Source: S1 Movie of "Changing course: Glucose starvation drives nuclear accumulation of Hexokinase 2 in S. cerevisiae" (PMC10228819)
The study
The authors use live-cell confocal microscopy, mutants and biochemistry in the budding yeast Saccharomyces cerevisiae to ask where Hxk2, an enzyme that phosphorylates glucose, is located in the cell at different glucose levels, and what controls this.

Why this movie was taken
It is a fluorescence recovery after photobleaching (FRAP) experiment. hxk2Δ cells carry a low-copy plasmid expressing Hxk2-GFP (green) from its own promoter and were moved from 2% to 0.05% glucose (normally for 2 h) before filming. A region in the nucleus, located with a red nuclear marker (Tpa1-mScarlet; no red is visible in the frames shown), was bleached with a 1 s pulse of 488 nm laser. Images were taken before bleaching, immediately after, and then every minute for 20 min; the 22 frames fit this scheme. An adjacent unbleached cell served as the control for bleaching caused by imaging. A separate movie shows free GFP for comparison. There is one panel, with no printed clock or scale bar.

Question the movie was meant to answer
Does Hxk2-GFP signal return to the bleached nuclear region, and if so how fast and how much?

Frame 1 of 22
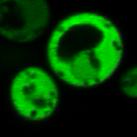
Hxk2, the main hexokinase of yeast growing on glucose, phosphorylates incoming sugar in the cytosol to start glycolysis. These cells were shifted to low glucose, a condition in which other work finds Hxk2 phosphorylated near its N-terminus and shifted from dimers towards monomers. In the large cell, Hxk2-GFP fills the cytosol and is excluded from the big dark vacuole. The rounded compartment tucked against the vacuole is probably the nucleus: its signal is clearly weaker than the cytosol's but far above the vacuole's, so a pool of Hxk2 appears to reside there, although some out-of-focus cytosolic light may contribute. The dark body beside it is probably another vacuolar lobe, and the small dark spots in the cytosol are probably other organelles that exclude the enzyme.

Neighbouring cells differ widely in brightness, as expected if plasmid copy number varies, though focal depth may add to this. The bright smaller cell is a likely unbleached control.

This is evidently the pre-bleach state. Bleaching will destroy nuclear fluorescence without removing the protein, so any recovery must come from unbleached Hxk2-GFP entering through nuclear pores. At about 80 kDa, the monomeric fusion should diffuse through pores slowly, so the rate of return will test how readily Hxk2 exchanges between the compartments.

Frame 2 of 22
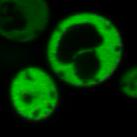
The 1 s pulse has destroyed nearly all the fluorescence in the nucleus, which falls to about a tenth of its earlier signal and is now almost as dark as the vacuole. The Hxk2 itself should still be there, only unseen. Any cytosolic haze above and below the nucleus should refill quickly by diffusion, so this darkness suggests the pre-bleach signal came mostly from nuclear Hxk2-GFP, easing my earlier worry about out-of-focus light.

The large cell's cytosol has also dimmed, by about a quarter and fairly evenly, while the unbleached smaller cell has not. Cytosolic Hxk2-GFP probably passed through the beam and then mixed within seconds. The nuclear edge nevertheless stays sharp, so the envelope holds this mobile pool back, at least over this short time.

A faint arc persists between nucleus and vacuole, probably a thin layer of cytosol. The dark body beside the nucleus now merges with its outline, though a patch as dark as the vacuole still marks that flank, as expected for an overlapping vacuolar lobe. In the smaller cell, the dark organelles have shifted or left the focal plane.

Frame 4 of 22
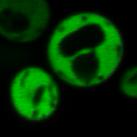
The nucleus is refilling only very slowly, if at all. About two minutes after the pulse by the stated schedule, it is at most slightly brighter than the vacuole, mainly along its lower side, where spill from the nearby cytosol could explain the haze. Bright Hxk2-GFP surrounds the nucleus, so supply is not limiting; passage through the pores probably is. Free GFP, at 27 kDa, typically equilibrates across yeast pores much faster, so this lag fits a fusion near or above the size that diffuses easily, without rapid import.

Meanwhile the vacuole has changed shape or turned through the focal plane: its lobe beside the nucleus has withdrawn, and cytosol now occupies that side. The arc between the two organelles has widened and brightened, which supports its being a cytosolic layer, so it should not be counted as nuclear recovery. In the control cell, the central dark compartment, probably vacuole, also changes outline each minute, while the cytosol stays bright, so imaging itself bleaches little.

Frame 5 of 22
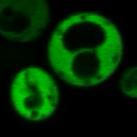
About three minutes after the pulse, the nucleus has regained very little Hxk2-GFP. Its interior is faintly and fairly evenly brighter than the vacuole, and the one-sided haze along its lower edge is less obvious, which fits that haze being spill from nearby cytosol. A trickle of entry through the pores is possible, but the difference is too small to call recovery. Hxk2-GFP remains plentiful and evenly spread around the sharp nuclear boundary, so the envelope, not slow mixing in the cytosol, still appears to limit exchange.

The vacuole has rounded from a curved bean into a plump oval and now presses closer to the nucleus, thinning the cytosolic layer between them. The nucleus keeps its shape and place, so its darkness is not simply a loss of focus. In the control cell, the dark compartment now appears as a rounded body with a narrow arm, probably vacuolar lobes shifting through the focal plane; its cytosol stays bright.

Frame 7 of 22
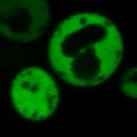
About five minutes after the pulse, Hxk2-GFP is still not refilling the nucleus to any real extent. The nuclear interior is slightly but now more consistently brighter than the vacuole, which would fit a slow trickle through the pores, yet it remains far below the surrounding cytosol and its own pre-bleach level. Rapid exchange of the whole nuclear pool therefore looks increasingly unlikely.

The vacuole has narrowed and tilted into a sausage shape, reducing the cytosolic layer against the nucleus to a short sliver. The nucleus, steady until now, seems to have gained a blunt extension toward the vacuole, which began as a faint bump a minute earlier. The core of this extension is darker than the nuclear interior and close to the vacuole, and it lies on the flank that carried the dark body before the pulse. It is therefore probably a vacuolar lobe turning into focus over the nucleus rather than bulging nuclear envelope.

In the control cell, the dark compartment shrinks to a narrow bar and then two small spots, probably vacuole leaving the focal plane, while the cytosol stays bright.

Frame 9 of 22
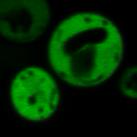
About seven minutes after the pulse, the nucleus still holds little visible Hxk2-GFP. Its interior is slightly brighter than at five minutes, mostly on the side away from the cell's centre and toward the cortex, but its once-sharp border has blurred, especially at the cortical end. Slow entry through the pores is possible, but the nucleus probably moved partly out of the focal plane, letting cytosolic light overlap it, so this rise is weak evidence for recovery.

The blunt extension has merged into a broader, boxier outline, and a dark patch now lies inside on the same side. The patch is about half as bright as the rest of the nucleus and sits where the dark body lay before the pulse, so a vacuolar lobe overlapping the nucleus is the likeliest reading, with nucleolus less likely. The vacuole itself narrows, then bends into a shallow arch, and the cytosolic layer between the organelles thins to a thread.

In the control cell, a faint dimmer area has appeared within the bright cytosol, possibly its nucleus coming into focus.

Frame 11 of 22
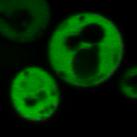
About nine minutes after the pulse, the nucleus still excludes most of the unbleached Hxk2-GFP around it. Its border sharpens again and its interior is faint, clearly above the vacuole but no brighter than two minutes ago, so much of the rise I noted at seven minutes was probably overlapping cytosol. The dark patch inside has faded to a slightly darker band along the same flank, a change that fits a vacuolar lobe moving through focus better than a fixed structure such as the nucleolus.

The blunt extension toward the vacuole is distinct again and continues into this darker band, so it too is probably vacuole overlapping the nucleus, although its narrow tip is too blurred to assign. It meets the vacuole where nucleus–vacuole contacts could form, but no marker shows them here.

The vacuole goes from a bent rod to a large and a small lobe joined by a narrow neck, by constriction or rotation, and cytosolic Hxk2-GFP fills the wedge opened beneath.

In the control cell, a rounded, only slightly dimmer area is now clearer. If this is its nucleus, an unbleached one retains substantial Hxk2-GFP.

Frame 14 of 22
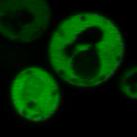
About twelve minutes after the pulse, the nucleus has regained very little Hxk2-GFP: its interior stays faint inside a sharp border. Relative to the cytosol it has recovered less than a tenth of what the pulse removed. This argues against rapid shuttling, since even fast import balanced by fast export would have replaced bleached molecules with bright ones. The nuclear pool probably turns over slowly in both directions. Laser damage to the pores is an unlikely cause, because in the companion movie free GFP re-enters a bleached nucleus within a minute, though that is a different cell.

The vacuole becomes a continuous arch, then again shows a large and a small lobe joined by a narrow neck. This reversal favours bending through the focal plane over lasting fission. The small lobe now lies against the nuclear flank, and the extension over the nucleus tapers to a narrow stalk touching the large lobe.

In the control cell, the rounded, slightly dimmer area persists as the vacuole shrinks to one spot, strengthening its identity as the nucleus. Imaging has dimmed this cell by about a quarter, yet the nucleus keeps pace with its cytosol, so repeated imaging is unlikely to be what keeps the bleached nucleus dark.

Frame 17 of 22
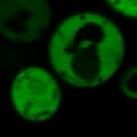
About fifteen minutes after the pulse, the nucleus takes up Hxk2-GFP only as a trickle. Its interior has brightened by about a third since the pulse while every other compartment has dimmed under imaging, so a little unbleached enzyme probably has entered, yet it holds only about a fifth of the cytosol's signal, against three quarters before bleaching. If exchange continues, it would need far longer than this to replace the pool seen before bleaching. Such a trickle could still have built that pool during the roughly two hours in low glucose, so little recovery here does not mean Hxk2 never enters.

The moving vacuole offers a useful contrast. It straightens into a club that squeezes the cytosolic pocket against the nucleus to a sliver, then arches again, and bright Hxk2-GFP reoccupies the pocket within a minute. The enzyme right outside the envelope is therefore mobile, which again points to the envelope as the barrier. The extension thickens from a stalk to a broad neck against the large vacuolar lobe and is darker than the nucleus along its flank.

In the control cell, the slightly dimmer area sharpens into a round disc while vacuolar lobes shift around it, further supporting an unbleached nucleus that keeps its Hxk2-GFP.

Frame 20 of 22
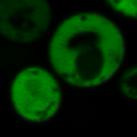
About eighteen minutes after the pulse, the nucleus still shows no substantial return of Hxk2-GFP. Its interior is as faint and even as three minutes ago, while the adjoining cytosol stays about five times brighter. With the movie nearly over, only a small part of the bleached pool has exchanged, so Hxk2 either crosses the pores slowly or is partly retained inside; this experiment alone cannot separate the two.

The vacuole's small and large lobes join into one arch, which then shrinks and blurs as it probably leaves the focal plane, and the cytosolic pocket beneath fades to a faint haze. The neck over the nucleus darkens to nearly vacuole level, then fades with this change, leaving a rounded nucleus, so it moves with the vacuole and is probably an overlapping part of it.

In the control cell, the presumed nucleus loses its crisp outline but stays only slightly dimmer than the cytosol.

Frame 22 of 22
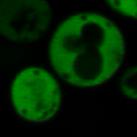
Twenty minutes after the pulse, the nucleus ends the movie almost as dark as the pulse left it, so little unbleached Hxk2-GFP has entered. Its interior is about a third brighter than just after bleaching, although imaging has meanwhile dimmed both this cell's cytosol and the control cell by a little over a third. Relative to cytosol, roughly 15% of the lost signal has returned. In the control cell the presumed nucleus, a round disc a minute ago, is now less distinct but still holds about four fifths of its cytosol's signal. The nuclear pool in low glucose therefore seems to exchange slowly, over much longer than 20 minutes. Slow pore passage, plausible for an ~80 kDa monomer and more so for a dimer, or retention inside could explain this. Free GFP in the companion movie returns within a minute, so general damage to the pores is unlikely.

The vacuole keeps moving: its arch swells, then becomes a round lobe with a hazier side lobe, probably partly out of focus. The nucleus is briefly rounded behind a thin cytosolic layer, then a neck as dark as the vacuole rejoins it. Its darkness and its return with the vacuole's movement favour vacuolar overlap, though an envelope contact remains possible.

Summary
Hxk2 phosphorylates glucose, mainly in the cytosol. Before the pulse (frame 1), Hxk2-GFP filled the cytosol of these low-glucose cells, was excluded from the vacuole, and was present in the probable nucleus at about three quarters of the cytosolic level. The 1 s pulse left the nucleus nearly as dark as the vacuole, at a tenth of the cytosol's signal, and dimmed the same cell's cytosol fairly evenly by about a quarter, probably because mobile enzyme passed through the beam and mixed.

By the stated schedule, the nucleus was unchanged at 3 minutes (frame 5). A hazy rise at 7 minutes (frame 9) came with a blurred border and is unreliable. Over the rest of the movie the interior brightened very slowly, and by 15 and 20 minutes (frames 17 and 22) it reached about a fifth of the cytosol's level. Meanwhile the vacuole repeatedly changed shape, and cytosolic enzyme refilled the spaces it left. Imaging gradually dimmed the control cell by a little over a third, but its presumed nucleus kept about four fifths or more of its cytosol's signal. Throughout, the nuclear envelope separated two pools that exchange slowly.

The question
Hxk2-GFP does not return appreciably to the bleached nucleus within 20 minutes. Measured against the cytosol, which corrects for imaging bleaching and the initial cytosolic loss, only about 15% of the lost signal comes back. The raw nuclear signal rises by about a third while all else fades, so a slow trickle is likely, although a small focus shift could contribute. Frames 1 and 2 show the loss; frames 5, 17 and 22 show the lack of return.

In the companion movie, free GFP regains its pre-bleach nuclear enrichment within a minute of the pulse. Its pores therefore still pass a small protein, which makes general laser damage an unlikely reason for Hxk2's slowness. An earlier model has nuclear Hxk2 phosphorylated in low glucose and exported by Xpo1 (PMC9613766). Slow replacement of the nuclear pool here argues against rapid import and export of most of it.

The movie answers clearly for this cell that fast exchange is absent and that little returns; a reliable fraction and rate need many cells. It cannot separate slow pore passage from nuclear retention.

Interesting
1. The vacuole bends, narrows and shows joined lobes within minutes, while the nucleus largely keeps its place. This could be remodelling in low glucose or rotation through focus. I am confident of the shape changes, not their cause. Three-dimensional imaging with a vacuolar membrane dye, at 2% and 0.05% glucose, would tell.

2. A dark neck repeatedly joins the nucleus and vacuole (frames 7, 17 and 22). It is darker than the nucleus, often near vacuole level, and lies on the flank that held a dark body before the pulse, so it is probably a vacuolar lobe. It could still mark a nucleus–vacuole contact, which other work finds enlarged in glucose starvation (PMC12669968). I am moderately confident of the lobe and not of the contact. Nvj1 with nuclear envelope and vacuolar markers, plus an nvj1Δ strain, would test this.

3. The pulse dims the target cytosol evenly, and Hxk2-GFP refills pockets beside the vacuole, suggesting that most cytosolic enzyme is mobile rather than bound to a stable structure. I am moderately confident, since images a minute apart miss the mixing itself. Cytosolic FRAP at sub-second intervals or fluorescence correlation spectroscopy could measure the mobile fraction and perhaps its size.

